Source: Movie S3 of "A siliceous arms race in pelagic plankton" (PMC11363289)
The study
The authors keep adult Temora longicornis, a marine calanoid copepod, for two weeks on a dinoflagellate (Heterocapsa triquetra) or on one of two silica-shelled diatoms (Coscinodiscus radiatus or Thalassiosira weissflogii). They then examine the mandible teeth by scanning electron microscopy and film how copepods deal with individual prey cells.

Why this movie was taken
It is one of three example high-speed videos of feeding. A single T. longicornis is glued to a human hair and offered C. radiatus, a disc-shaped diatom (equivalent spherical diameter about 20 µm; longest dimension roughly 22 to 80 µm). The view is a single greyscale panel with no fluorescent marker or colour code. Playback is slowed 1:7; the recording frame rate and real times are not given here, and no clock is printed. The copepod's previous diet and whether the diatoms were thin- or thick-shelled (grown in high or low light) are not stated for this clip. Scale bar 0.2 mm.

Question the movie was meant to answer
How does the copepod handle an individual diatom cell, and what becomes of that cell?

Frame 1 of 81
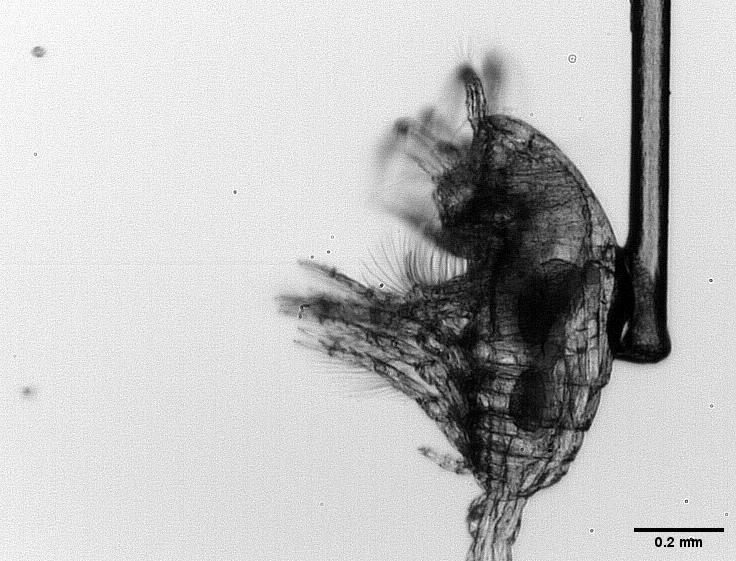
The copepod is generating a feeding current and has no diatom in its grasp that I can identify. *Temora longicornis* is seen from the side, head uppermost, with its back glued to the hair so that its ventral limbs can move freely. The appendages around the head, probably the antennae and mandibular palps, are smeared by motion while the body outline and the limbs behind them stay sharp, so these limbs are beating fast. Behind the mouth, a comb of long, curved setae, most likely on the maxillae or maxillipeds, stands open and still; the swimming legs are held together, projecting ventrally. Dark masses inside the trunk are probably gut contents, though reproductive tissue could look similar.

In calanoids generally, the beating limbs draw water past the body, prey is sensed by touch or chemistry, and the setose mouthparts then redirect and hold it. The mandibles, whose toothed edges are tipped with silica, bite it at the mouth. *Coscinodiscus* counters with its own silica shell, so handling tests tooth against shell: the cell may be eaten, cracked or rejected. Two out-of-focus bodies, roughly 20–35 µm across, lie well off the ventral side and are plausible diatoms, still beyond the limbs' reach.

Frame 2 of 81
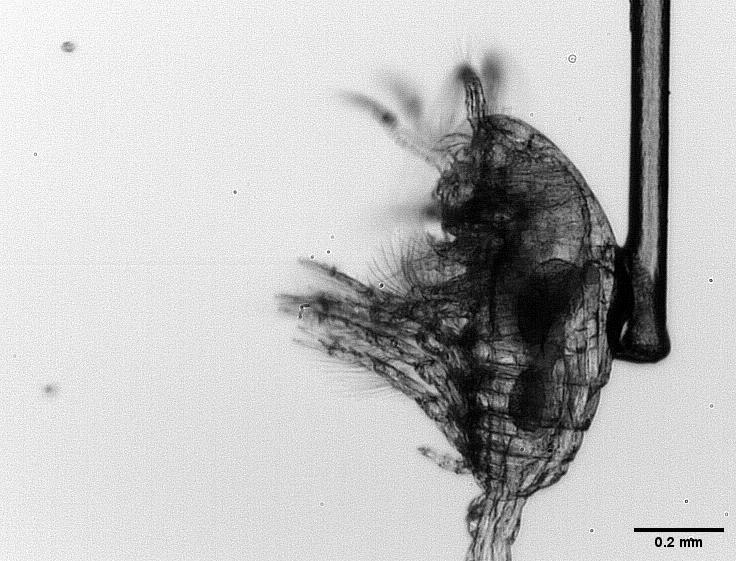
The feeding current is now visible at work: it is carrying both suspended bodies toward the copepod. The one level with the head has moved about 65 µm and the one level with the trunk about 50 µm, both toward the ventral side. Their similar direction fits passive transport in a broad inflow, as expected for diatoms, which have no flagella to swim with. Tiny specks nearby stay fixed, so they are probably dirt on the glass rather than tracers of the flow.

The copepod drives this inflow by beating its head limbs. A long branch, probably of the antenna, now reaches forward and outward, while a limb nearer the mouth, perhaps the mandibular palp, has swung off the setal comb. Another setose mouthpart, possibly the maxillule, now overlaps the base of the comb, whose outer setae hold their place. Neither body is within reach, so this looks like continued current generation, with no sign yet of a capture response.

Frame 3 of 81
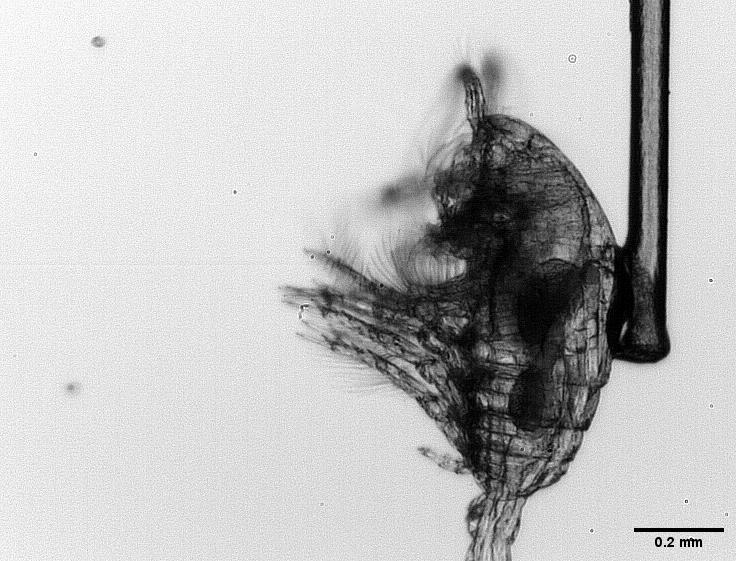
The copepod is still pumping water rather than handling prey, and its feeding current is steady. The candidate diatom level with the head advanced about 70 µm and the one level with the trunk about 50 µm, nearly the same steps as before. The head-level cell is therefore being carried faster, and it drifts slightly headward as it approaches, so the inflow is not uniform across the ventral side. Its sharper, oval outline, about 30 µm long, would fit a tilted *Coscinodiscus* disc.

The long limb branch that reached forward, probably the antenna's, is no longer extended there; a blurred limb now sits level with the mouth region. This fits a backward sweep, although the frames may be too far apart to follow a single beat. The mouthpart overlapping the setal comb has shifted, exposing an open, curved basket of setae with no cell inside. Both candidates remain more than half a millimetre from the mouth, and no capture response is evident.

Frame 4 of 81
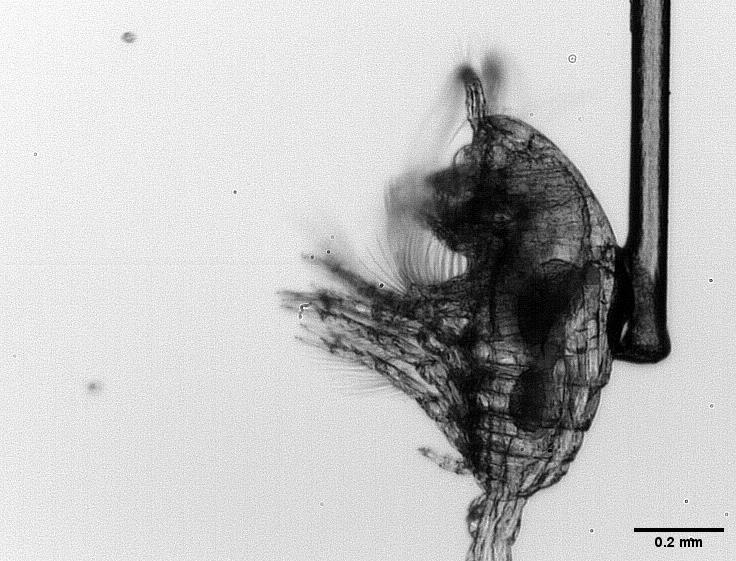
The copepod is still in its pumping phase, and the mouthparts keep beating with nothing in their grasp. The head-level candidate diatom moved another 68 µm or so and the trunk-level one about 47 µm, almost repeating their previous steps. The current is therefore delivering them steadily, and neither shows the acceleration expected once a cell enters the strong flow near the limbs. Both remain roughly 0.8 mm from the mouth, probably too far to be sensed by touch.

The limb that stood out in front of the mouth has been replaced by a broad, smeared fan of setae, so that appendage, perhaps the mandibular palp or maxillule, is at another phase of its stroke. Behind it the setal comb lies uncovered, its long setae evenly spaced and arching headward from their base, with no cell between them. The slender setose limb just behind the comb, possibly a maxilliped, has shifted slightly and its setae have blurred, so it may be joining the beat.

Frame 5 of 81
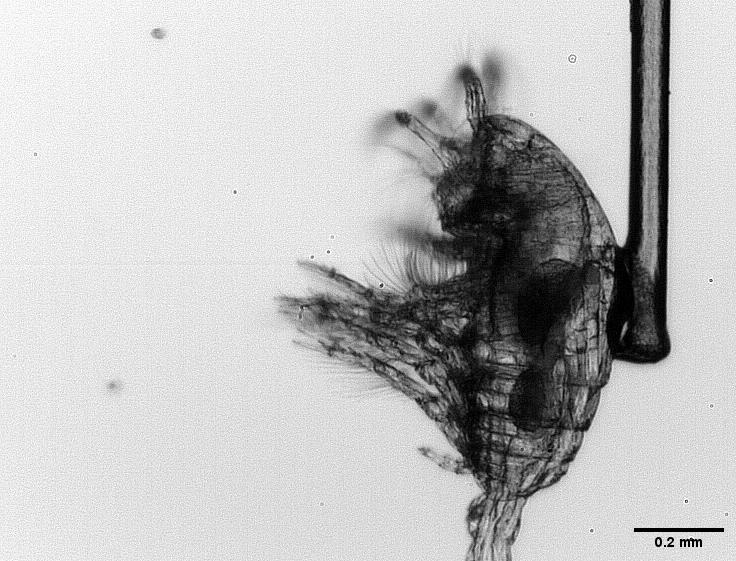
The copepod is partway through another beat cycle, with its feeding current running and no prey in hand. The branch that is probably the antenna's again reaches forward and outward from the head, much as in the second frame. Its shaft is sharp while its terminal setae are smeared, as expected if the limb is near a turning point and the setae are still sweeping through the water. This recurring pose supports a repeating stroke. The broad setal fan in front of the mouth is gone, and a blurred limb, perhaps the mandibular palp or maxillule, now crosses the tips of the still-empty comb.

The slender limb behind the comb is sharp again, so its blur one frame ago was brief, which would fit one phase of a beat shared with the other mouthparts.

The inflow carried the head-level candidate diatom about 66 µm and the trunk-level one about 45 µm, again without acceleration. The head-level one is still more than 0.5 mm from the extended limb tip, and the copepod shows no directed response to it.

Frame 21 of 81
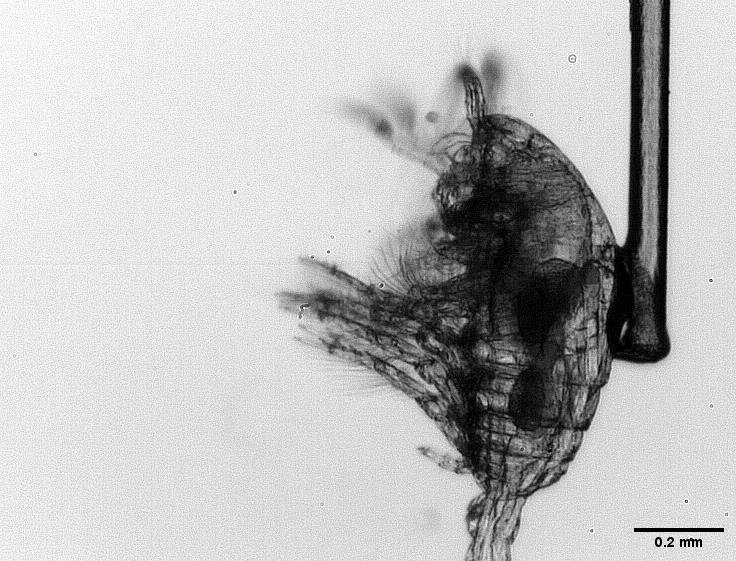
The feeding current has brought a candidate diatom into the beating head limbs. This is the head-level cell, followed almost frame by frame: it came in steadily, slowed ahead of the antennules, then dropped past the head front toward the mouth, at up to about 85 µm per frame. It has now turned back headward and lies between the antennules and the forward-reaching limbs that are probably the antennae, about 0.2 mm from the mouth. The turn came as these limbs swung forward. A smooth inflow alone would not readily produce this reversal, so the limbs, or the water pushed on their return stroke, probably moved the cell. That could be the start of handling or just unsteady flow near the limbs; contact is not resolved because both are blurred.

The trunk-level cell has been swept tailward past the swimming legs, increasingly out of focus, and appears to be escaping capture. The copepod keeps its beat pattern, its setal comb holds no visible cell, and no bite or shell breakage is evident.

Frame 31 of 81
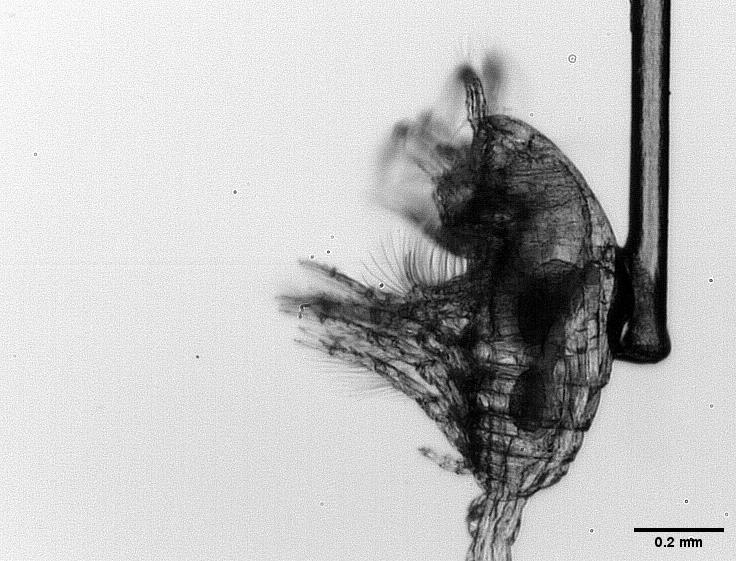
The copepod's beat is rocking the diatom back and forth beside its head without bringing it to the mouthparts. As the probable antennae sweep back, the cell is drawn about 90–100 µm toward the mouth; when they swing forward again it returns headward. Each cycle leaves it farther dorsal, by roughly 25 and then 50 µm, until it overlaps the base of an antennule. It then disappears among the limbs and against the dark head. In another calanoid, particles near the mouthparts likewise oscillate at the beat frequency, which may help the animal sense them (PMC6882890). Here the cell may be tossed by oscillating water or touched by the setae; contact is not resolved. The comb is empty each time the limbs clear it, and no grasp, bite or shell fragment is visible. The trunk-level cell has left view.

The pump still runs. As the antennae sweep back, the slender limb behind the comb flicks headward, so the two limbs probably move water together. A particle under 10 µm, too small for *Coscinodiscus*, drifts ventrally inward by about 35–40 µm per frame, confirming inflow. The copepod's general beating therefore continues, with no obvious switch to prey handling.

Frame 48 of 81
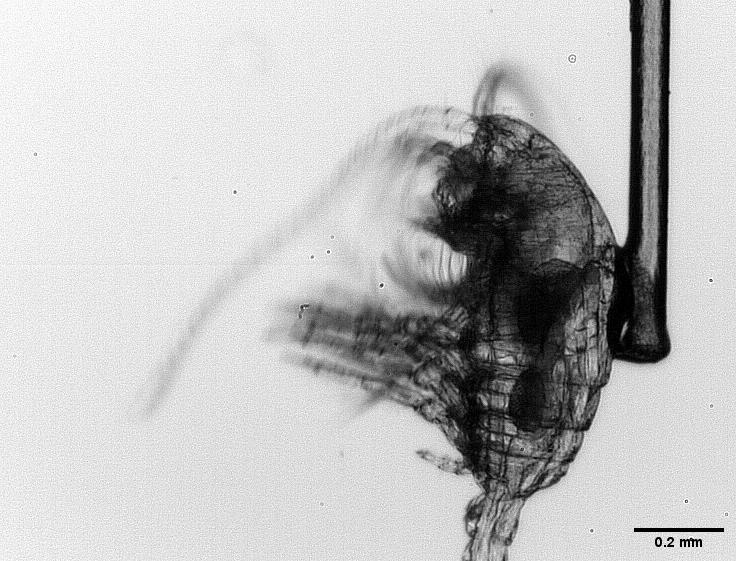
The copepod has broken off its routine pumping and started a whole-body reaction, probably an escape-like jump or a vigorous clearing movement. Just before it, with the beat still ordinary, the diatom reappeared overlapping the side of the head, about 0.1 mm behind the antennule base. It had crept there at a net rate of only about 7 µm per frame, past the mouthparts rather than into them. Then, within one frame, a long appendage, almost certainly an antennule, swung out from the head and down the ventral side, while the antennae and mouthparts folded over the setal comb. The antennule now reaches past the level of the swimming legs. These legs, held still until now, are smeared, with a streak on their tailward side that suggests a backward kick. In free copepods, folding antennules and kicking legs drive jumps; here the hair blocks displacement.

The trigger is unclear. The diatom lying beside the antennule base could have irritated the animal, but no contact is resolved. A roughly 20–25 µm round spot appears within the reopened setal basket in this frame only. It lies about 0.3 mm from where the diatom was last seen, so it is a second cell or, more likely, overlapping setae. A defocused disc, possibly another diatom, is approaching but remains over 0.4 mm from the head. No bite or shell breakage is visible.

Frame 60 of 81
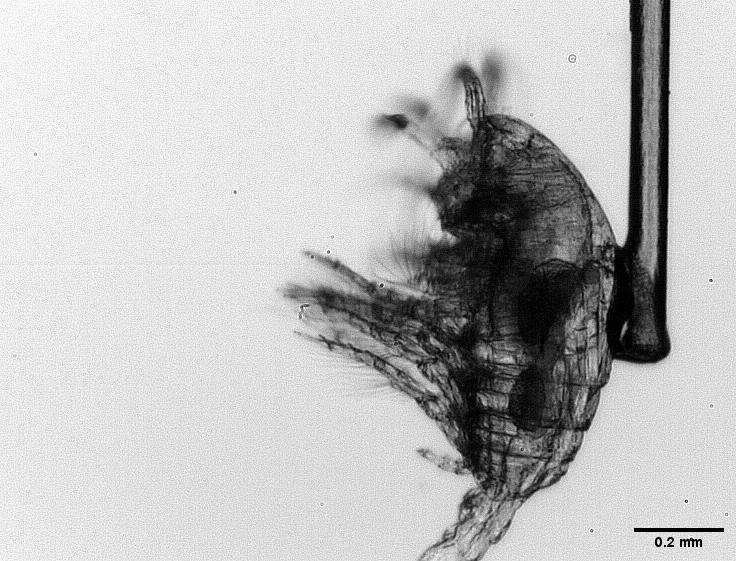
The copepod has ended its whole-body reaction and gone back to pumping, and the diatom is now being carried away along its flank. The cell reappears against the side of the trunk, then at its dorsal edge next to the hair, moving dorsally and tailward at about 25 µm per frame. It covered roughly a quarter of a millimetre during the reaction and the few frames after it, far faster than its earlier creep beside the head. The kick and antennule sweep probably flushed it tailward, though it was not seen in between. It appears unbroken and is heading away from the mouth.

The antennule is again carried at the front of the head, and the swimming legs are nearly still, fanned out ventrally. The forward limbs, probably the antennae, again swing out and back, while the slender limb behind the comb flicks headward. Two changes persist: the abdomen, previously in line with the trunk, is flexed ventrally, and the base of the setal comb, fixed before the reaction, now lifts away from the legs about once per beat. The comb limb has thus joined the movement, perhaps to clean or flush the basket. The round spot suspected there is not seen again, no cell is seen leaving on the ventral side, and I see no bite or shell fragments.

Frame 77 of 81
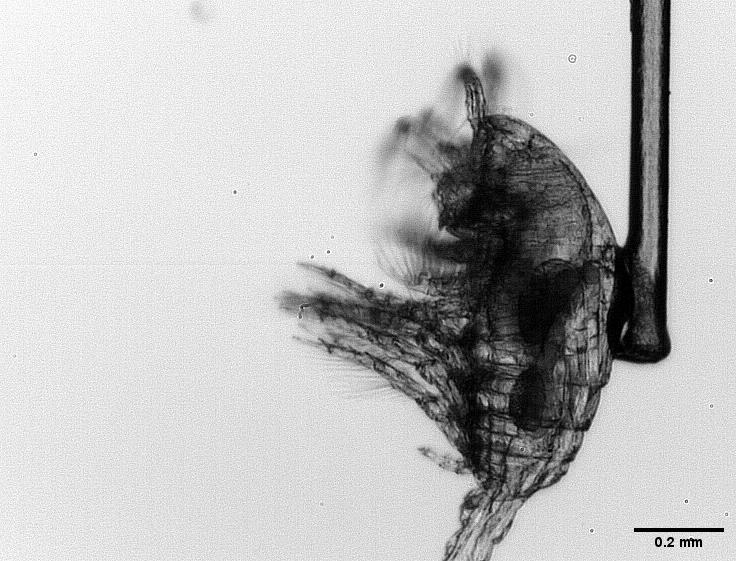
The copepod keeps pumping and holds no identifiable diatom, while the cell that had reached its head leaves past its back. This cell passed behind or in front of the hair, where it showed faintly through the shaft, and emerged in sharp focus, about 30–35 µm across, the same size as when it first approached. It then drifted away from the animal at only about 15 µm per frame and left view. Its path joins the head front, the side of the head, the trunk flank and the hair, so it is almost certainly the head-level diatom. It leaves apparently whole and uneaten, carried by the slower flow on the dorsal side.

The probable antennae swing forward, sweep back until their long setae fan over the comb, then swing forward again. The comb base still lifts about once per beat, so the mouthparts have not returned to their original pattern. The comb is empty whenever it clears. The swimming legs stay folded, so the whole-body reaction has not recurred here, and the abdomen has only partly straightened.

The current is drawing in another candidate diatom: a faint, defocused disc ahead of the head moves inward about 75 µm per frame at nearly constant speed. It remains roughly 0.5 mm from the forward limbs, with no directed response.

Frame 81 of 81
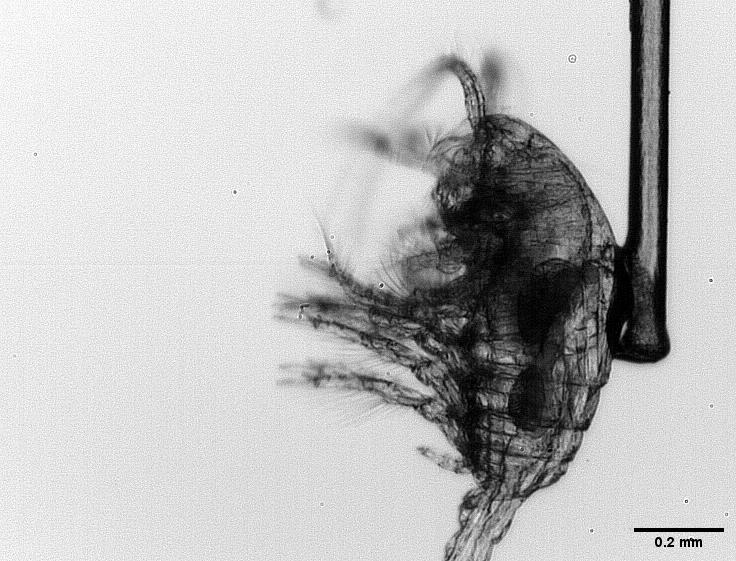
The copepod interrupts its pumping with a second, weaker jump-like reaction. An antennule swings from the front of the head into a ventral arc while the swimming legs smear. Within two frames the antennule is partly back, but the hindmost visible legs stay splayed tailward from the others, so recovery is incomplete as the clip ends. The mouthparts keep beating, and the slender limb behind the comb, possibly a maxilliped, flicks headward.

The trigger is unknown. The incoming disc was still about 0.5 mm from the head when the reaction began, and it continued inward at roughly 70 µm per frame without contact. The earlier diatom had already left view, so it cannot be the direct cause. Distant flow sensing, mechanical irritation or spontaneous struggling on the hair are all possible.

A dark, squarish spot about 30 µm across beside the probable antenna is most likely a limb segment, since a similar dark segment sits there at this phase of earlier beats. The comb looks empty when open, and I see no bite or shell fragments. The clip ends before the new disc arrives, so its fate is not shown.

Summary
*Temora* feeds by beating its head limbs to draw water, and the diatoms it carries, toward setose mouthparts that can hold prey for the silica-tipped mandibles. No clock is printed, so times are frame numbers. In frames 1–5, the current carried two candidate diatoms inward at steady rates, about 70 µm per frame near the head and 45–50 near the trunk. The trunk-level cell later passed tailward. The head-level one entered the limbs by frame 21 and was rocked back and forth with the beat until about frame 29. It then slipped dorsally past the antennule base, lay beside the head at frames 40–44, crossed the trunk flank at 53–58, and left behind the hair after frame 75.

The beat repeats about every 3.75 frames (possibly undersampled) above an almost motionless comb base until frame 46. Around 47–48, an antennule swept ventrally, the swimming legs kicked and the mouthparts folded over the comb. Pumping resumed, but the abdomen stayed flexed and the comb base lifted about once per beat, still visibly at frame 77. A second, weaker reaction began at frame 79.

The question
The diatom was delivered to the head limbs, jostled there, and left apparently whole and uneaten. The authors' legend calls this clip a rejection, and the track fits that. The cell was turned away at the head limbs; it was never seen in the comb or at the mouth. In their companion clip of an eaten cell, the diatom was brought among the ventral mouthparts and not seen again.

What the movie does not show is whether the copepod touched, tasted or tested the shell. Contact with setae is unresolved, and I saw no bite or fragment, so active rejection and a failed capture by oscillating flow look alike here. The cell was also hidden between frames 44 and 53. The round spot in the basket at frame 48 lies off this cell's path and appears only once, so it is weak evidence for a second cell.

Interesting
First, the diatom moved with the antennal beat, about 90–100 µm back and forth, while ratcheting dorsally. The return stroke may expel cells that are not grasped, or the copepod may probe them this way. I am confident of the motion, not of active control. Tracking diatoms and inert beads together at a higher frame rate would test this.

Second, the first reaction began while the diatom lay about 0.1 mm behind the antennule base, and the cell moved several times faster across that gap. The copepod may have flushed it away. However, in the companion clip a similar kick came before ingestion, so a kick alone does not mean rejection. Comparing reaction rates with and without cells beside the antennule would help.

Third, the comb base changed from still to moving after frame 47, with no cell visible in the comb. Cleaning or flushing is possible, and so is a changed posture after the kick. I am confident of the change, much less of its cause. Filming the mouthparts ventrally at higher magnification would separate these.

